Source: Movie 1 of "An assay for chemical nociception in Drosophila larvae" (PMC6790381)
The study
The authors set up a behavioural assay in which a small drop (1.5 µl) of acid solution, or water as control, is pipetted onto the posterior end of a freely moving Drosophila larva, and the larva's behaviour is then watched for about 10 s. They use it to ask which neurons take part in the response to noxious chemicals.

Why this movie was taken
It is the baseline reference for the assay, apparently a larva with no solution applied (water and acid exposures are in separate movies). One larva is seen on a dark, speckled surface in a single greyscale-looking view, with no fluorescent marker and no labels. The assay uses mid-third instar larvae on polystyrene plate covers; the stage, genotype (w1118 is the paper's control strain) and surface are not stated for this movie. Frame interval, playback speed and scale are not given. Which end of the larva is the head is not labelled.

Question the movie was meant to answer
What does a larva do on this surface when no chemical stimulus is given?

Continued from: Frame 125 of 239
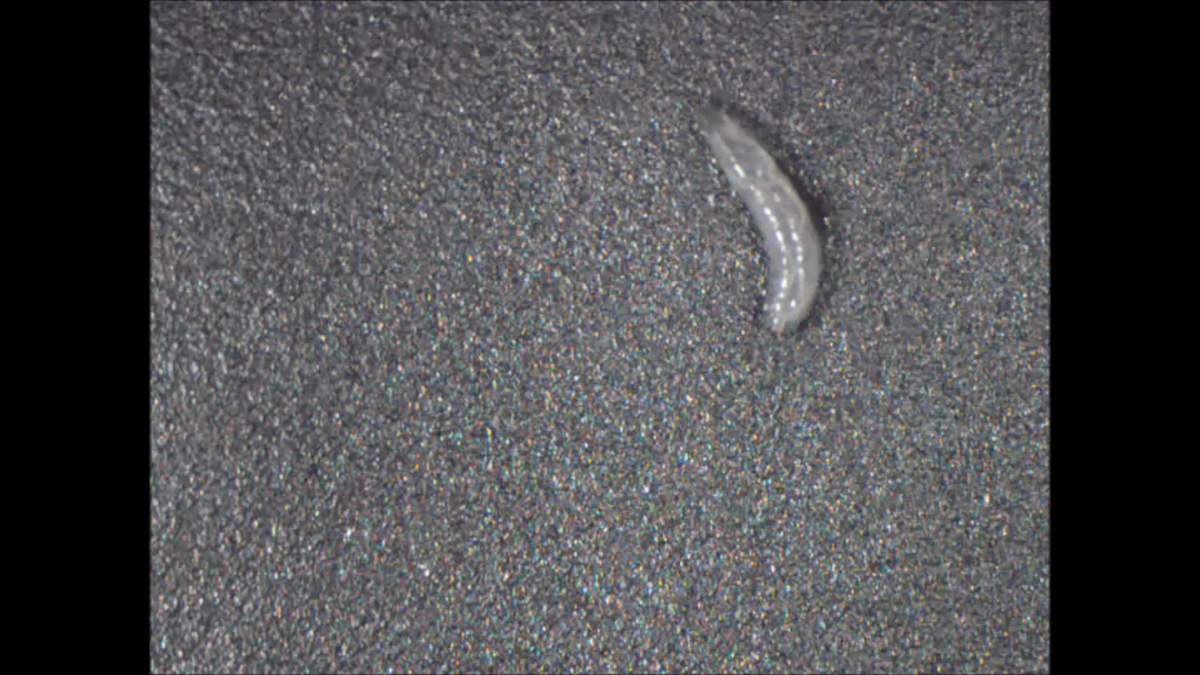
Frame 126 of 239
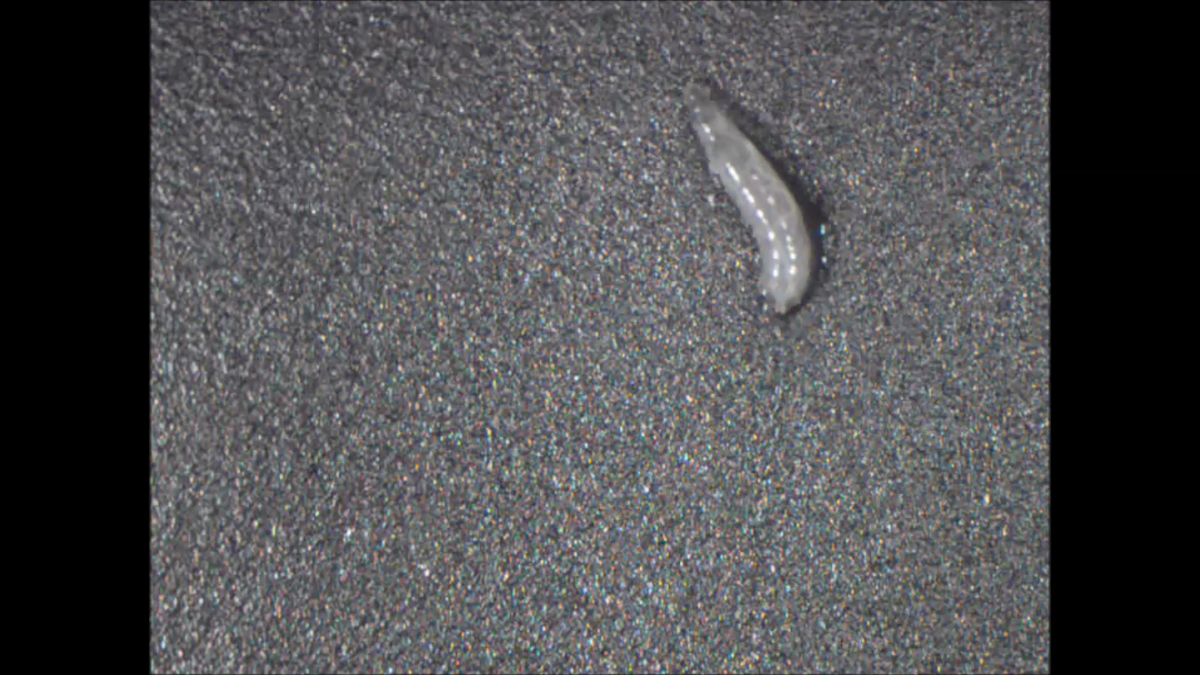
The larva continues its run on the new heading, so the forward travel did not stop at the hold. The head reaches ahead by about a tenth of body length and the tail follows by slightly less, leaving the body about as long as before and still gently curved.

The tail is no longer simply blunt: its small projections, probably the posterior spiracles, show again, as if the rear has been set down and is re-extending. Toward the front, the body narrows abruptly at a small shoulder on one flank, with slender front segments beyond it. That shoulder could be a fold where contracted segments meet extended ones, but its outline is ragged and stepped, so image compression may have made it. It is therefore weak evidence for where any contraction wave lies.

This sudden advance after an unchanged hold strengthens the case for repeated then skipped frames. Both rows of bright beads persist and travel is lengthwise, so nothing here indicates rolling.

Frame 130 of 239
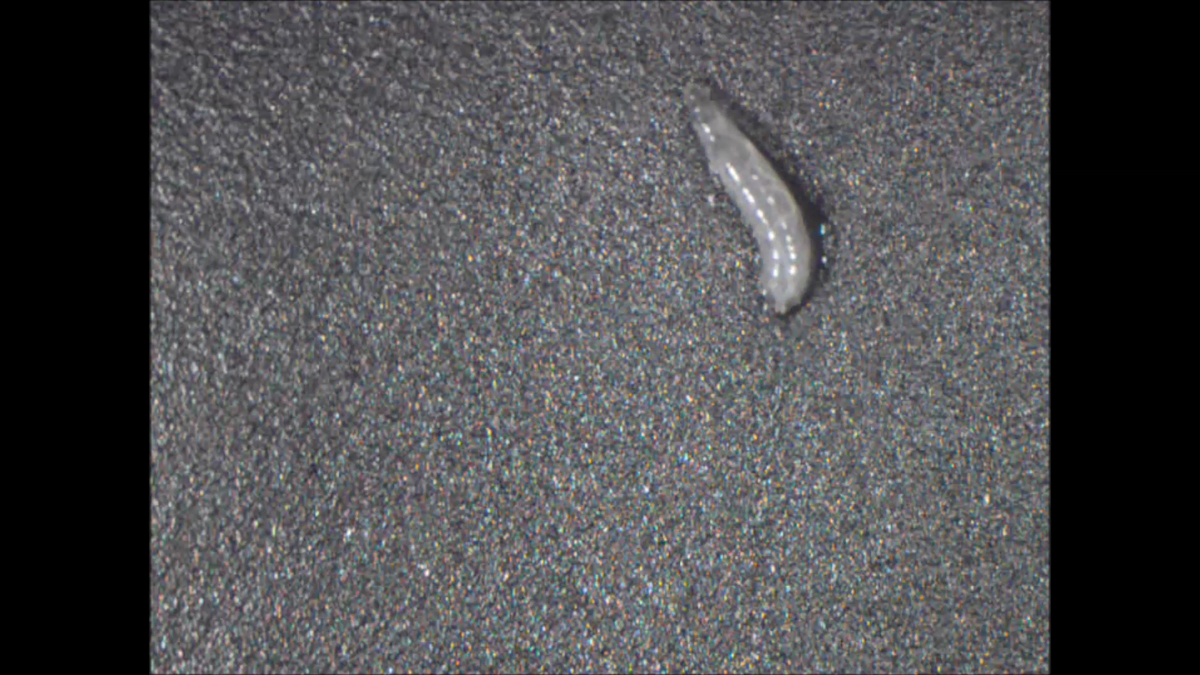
The larva does not visibly change over these four frames: the head stays extended on the new heading, the tail keeps its small projections showing, and body length and curve are the same.

The ragged shoulder behind the slender front segments also stays exactly in place. In a crawling larva, a fold marking the front of a contraction wave should move toward the head and vanish as the wave ends, so this gives no support to the idea that it marks a wave. A standing cuticle fold in a resting larva would look the same, and so would a compression fault carried through repeated frames. The same pattern of hold then jump came just before, so a rest and a repeat cannot be separated yet. Nothing here adds evidence of a pause, a head sweep or rolling.

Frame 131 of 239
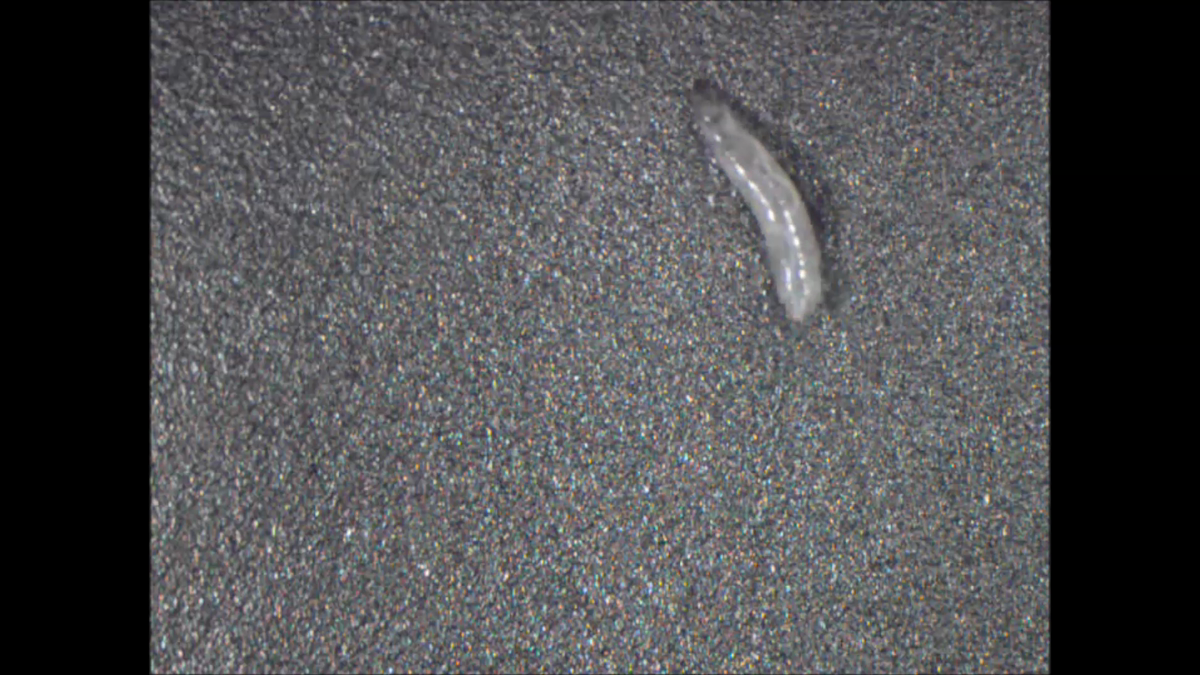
The larva stops gaining ground: its head darkens and draws back slightly while its rear lengthens backward and toward the outside of the bend. The tail tip shifts away from the head by somewhat less than a tenth of body length, and the rear becomes slimmer and more tapered. This differs from the paired forward advances seen earlier in this run.

Posterior muscles are probably relaxing after being drawn up, while contraction at the front retracts the head and pushes body fluid rearward. The dark tip could be mouthparts showing through, a lifted head or its shadow. A small backward slip or the start of reverse crawling is also possible, but two postures cannot show which way a wave runs. Head retraction preceded both earlier sweeps, yet no new curl is visible here.

The ragged shoulder near the front has disappeared as soon as the picture changed. That fits either a passing fold or a compression fault, so it does not show that contracted segments lay behind it. The altered bead rows could reflect a slight tilt, but do not establish rolling.

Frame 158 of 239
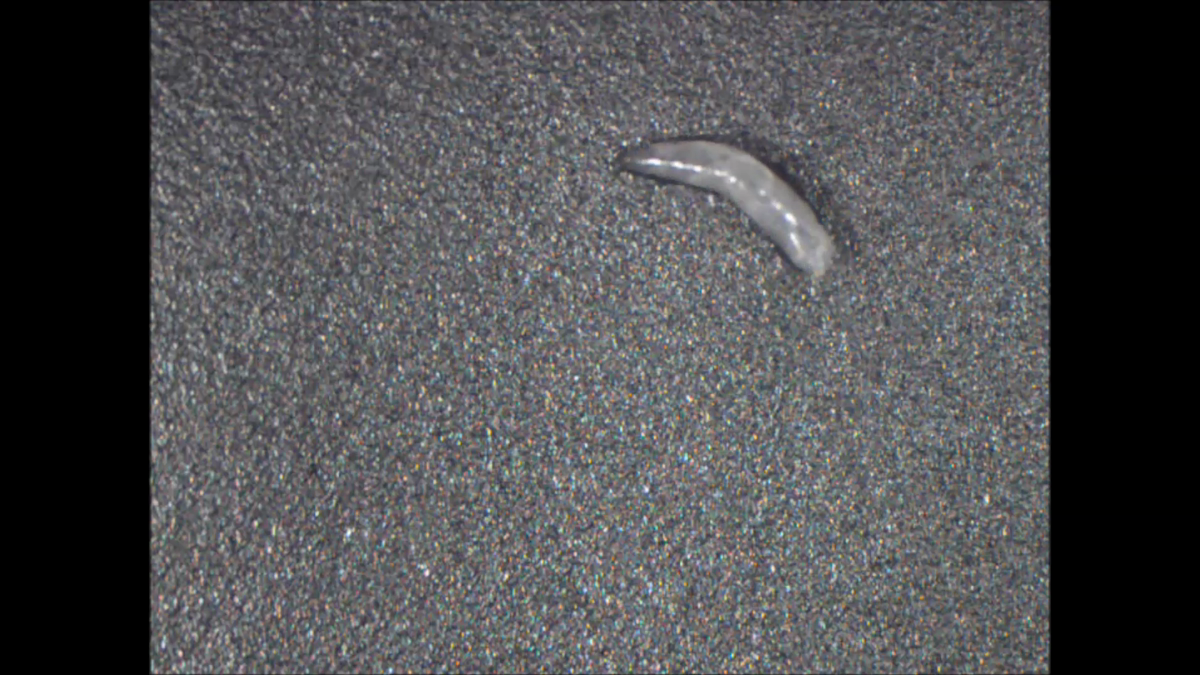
The larva makes a third exploratory turn and again takes the new heading. After a brief near-hold, the head draws back and curls toward the inside of the existing curve, then reaches out roughly at a right angle to the rear while the tail stays almost in place. The head then stretches further as the tail is drawn up, and finally the rear swings outward, opening the bend into a shallow curve.

This order makes the head retraction of frame 131 more likely the prelude to a sweep than the start of reverse crawling. Front segments probably shorten more on the inner side, then bilateral contraction resumes from the rear as the tail releases its grip. Neither muscle activity nor a complete wave is resolved.

The second bead row fades as the rear rotates to its new heading, which fits orientation-dependent reflections, though a slight tilt is possible. No sustained rolling is evident: bending, apparently without acid, again resolves into reorientation.

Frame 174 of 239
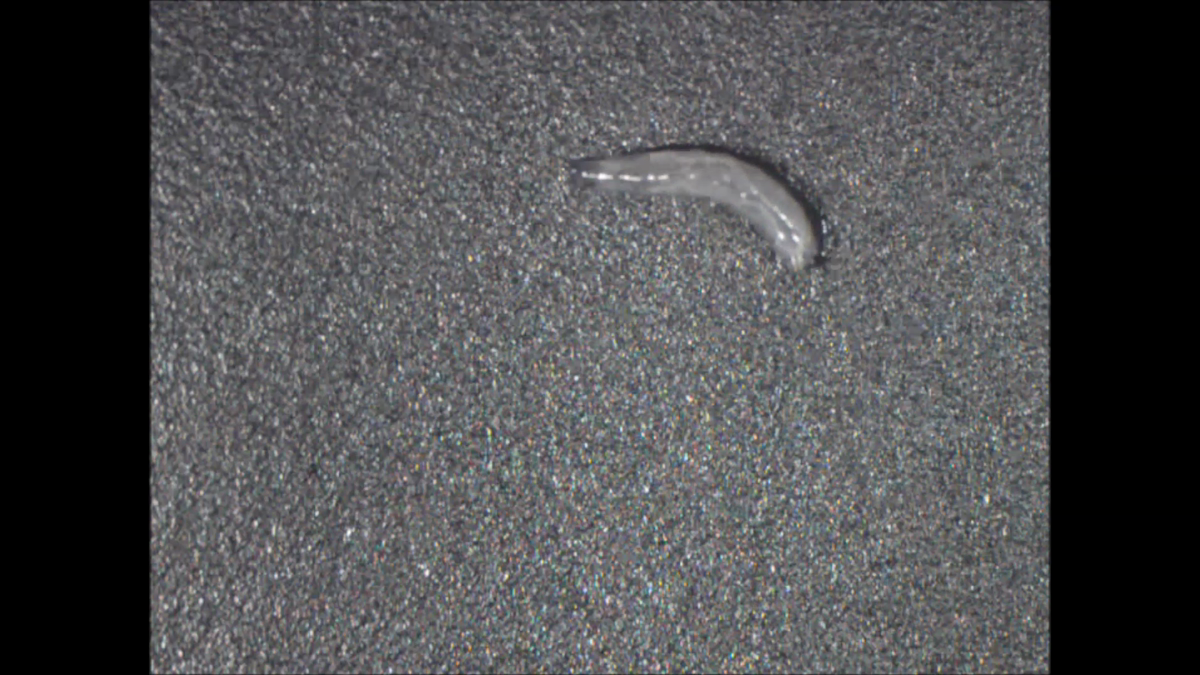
The larva carries the third turn into forward crawling, with its front leading and its rear still coming round. At first the head barely advances while the tail shifts slightly, the body thickens and the front shortens into a blunter tip. The head then reaches out and the front segments become slender; after a near-hold, the head reaches again as the tail is drawn up a little. Overall, the head gains roughly a fifth of body length and the tail less than half that, so the larva ends longer.

The early thickening fits a contraction wave nearing the front. Relaxation of the front muscles, with fluid pressure from behind, probably then extends the head, although no wave can be traced segment by segment.

The rear has not straightened into line, so the realignment at frame 158 was incomplete. The bend now lies further back along the body, as if the rear were following the head's curved path. This remains lengthwise travel with no evident roll.

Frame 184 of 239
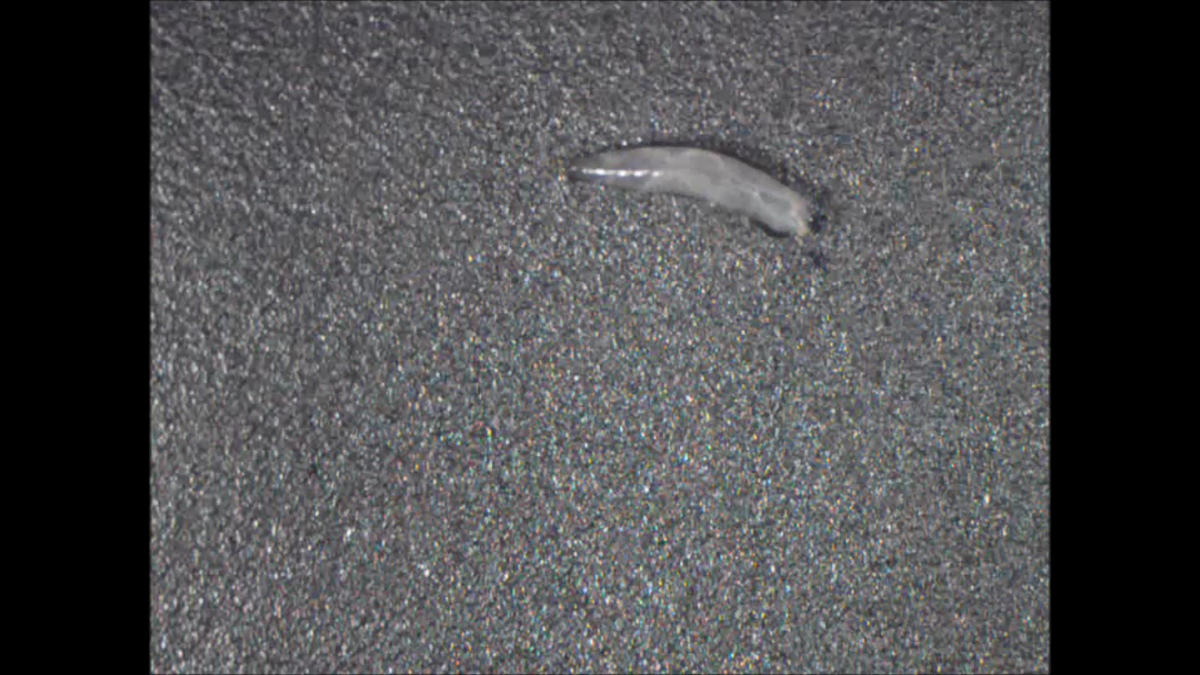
The larva brings its rear into line with the head, completing the turn left unfinished at frame 174. The tail is drawn up until it is blunt and the rear thickens, while the head gains only slightly. The tail then swings a little outward and lengthens again, its projections reappear, and the body ends slightly shorter and much straighter. Posterior muscles probably lifted and advanced the tail, then relaxed as it gripped again; the head's tiny retreat at the end leaves little net progress.

A small glistening bead, apparently liquid, brightens beside the tail as it lifts, then shrinks, and dark patches stay on the surface as the tail leaves, larger than the mark left during the first run. Fluid excreted or carried by the larva is the likeliest source. No pipette is seen, and in the study's water and acid movies the applied drop wets an area comparable to the larva or larger, far more than these patches. No rolling or sudden escape accompanies it.

The rear bead row joins the front row and then largely fades, supporting changing reflections over tracheae.

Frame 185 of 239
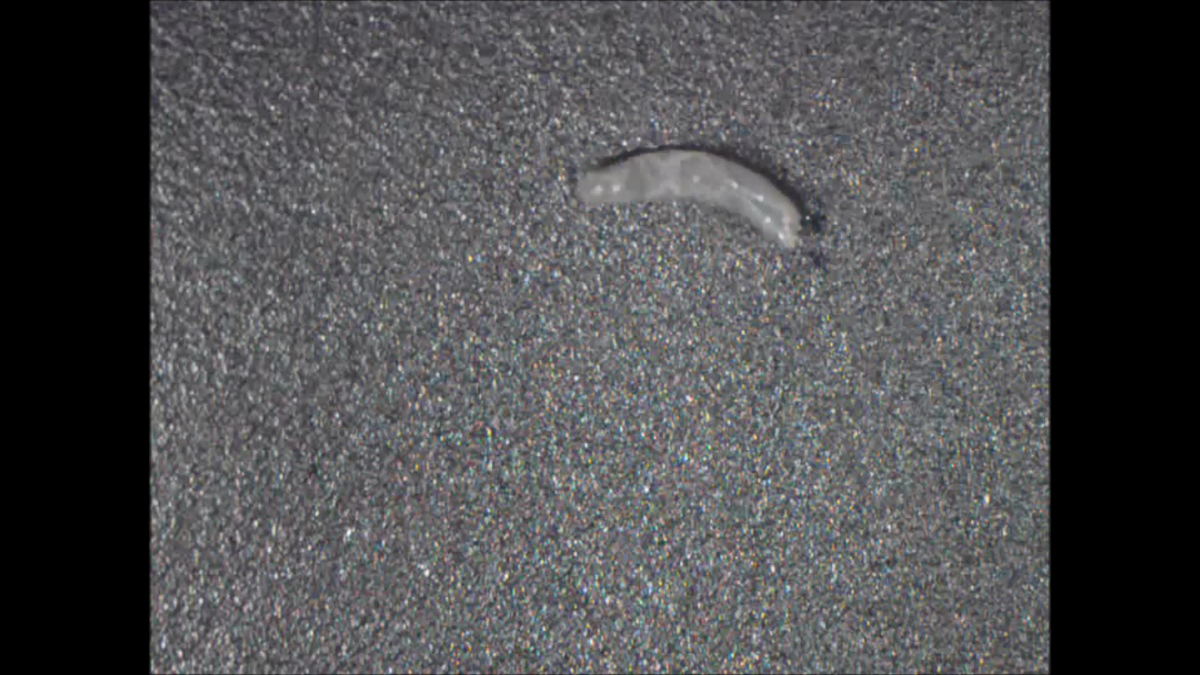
The larva shortens and bends again, undoing part of the straightening at frame 184. The head draws in from a slender taper to a blunt, rounded end, while the tail shifts forward and toward the inside of the curve. The body loses roughly a tenth of its end-to-end length, partly through the stronger bend, and the outer flank at mid-body hardly moves.

Front muscles have probably contracted and pulled the head segments in, with stronger shortening along the inner side. Head retraction preceded the earlier sweeps, so another may follow, but those sweeps kept the tail nearly still. Here both ends draw in, giving a shallow C.

The bright beads change from one row near the head to scattered spots in front and a row along the rear. A partial tilt about the long axis is possible, though altered reflections could do this too. Without sustained rotation or sideways travel, this is not evidence of rolling, nor can it be tied to the earlier moisture.

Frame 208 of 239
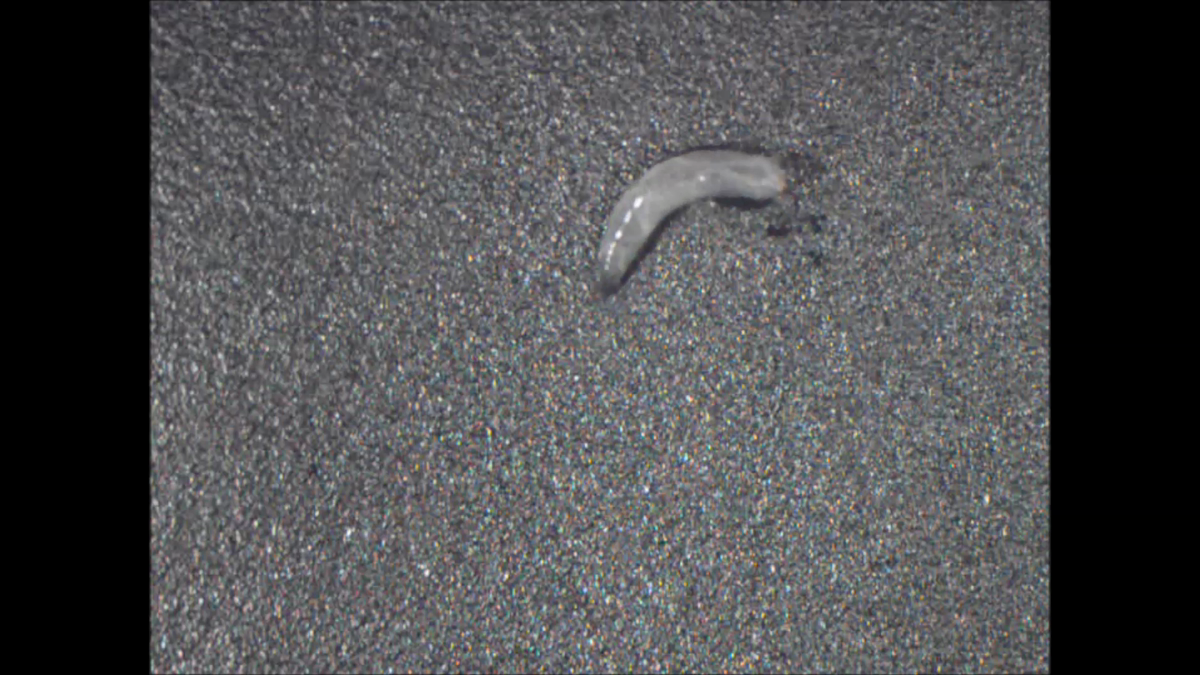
The larva makes a fourth exploratory turn and follows it, confirming that the shortening at frame 185 was the prelude to a head sweep. The head curls toward the inside of the shallow C until the body is almost a U, the tightest bend so far, while the tail stays nearly still. After a hold, the head briefly blunts and then reaches out, slim and dark-tipped. Only then does the tail lift and swing outward, opening the bend into a shallower curve.

Strong shortening of the inner side has probably given way to extension of the front by fluid pressure, with the rear then releasing its grip to realign. Even this deep bend, apparently without acid, ends in reorientation rather than evident rolling.

The glistening bead returns beside the tail, and dark marks remain on the surface when the tail leaves. That fits fluid excreted or carried by the larva, but no source is visible. The rear bead row again fades as the rear changes direction, favouring reflections, though a partial tilt is possible.

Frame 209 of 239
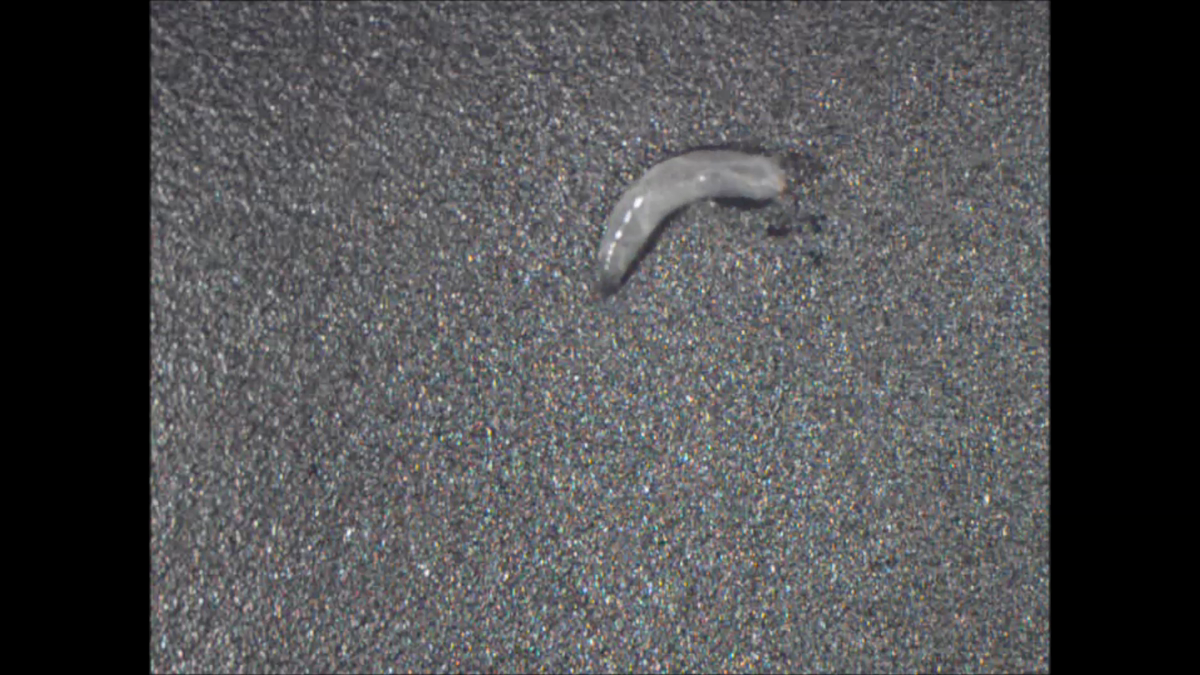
The larva does not visibly change over this single frame step. The head stays extended along the newly chosen heading with its dark tip in place, the tail keeps its position just clear of the dark marks on the surface, and the body holds the same shallow curve without any segment shortening or widening. The rear has therefore not swung further into line, and the fourth turn remains incompletely straightened.

The body wall may be holding this bend with steady, slightly uneven muscle tension between the tail's swing and the next stride, but a repeated frame would look the same, so this should not be counted as a pause. The dark marks neither spread nor shrink, which leaves the source of the moisture open. There is no new head sweep, rolling or fast escape crawling.

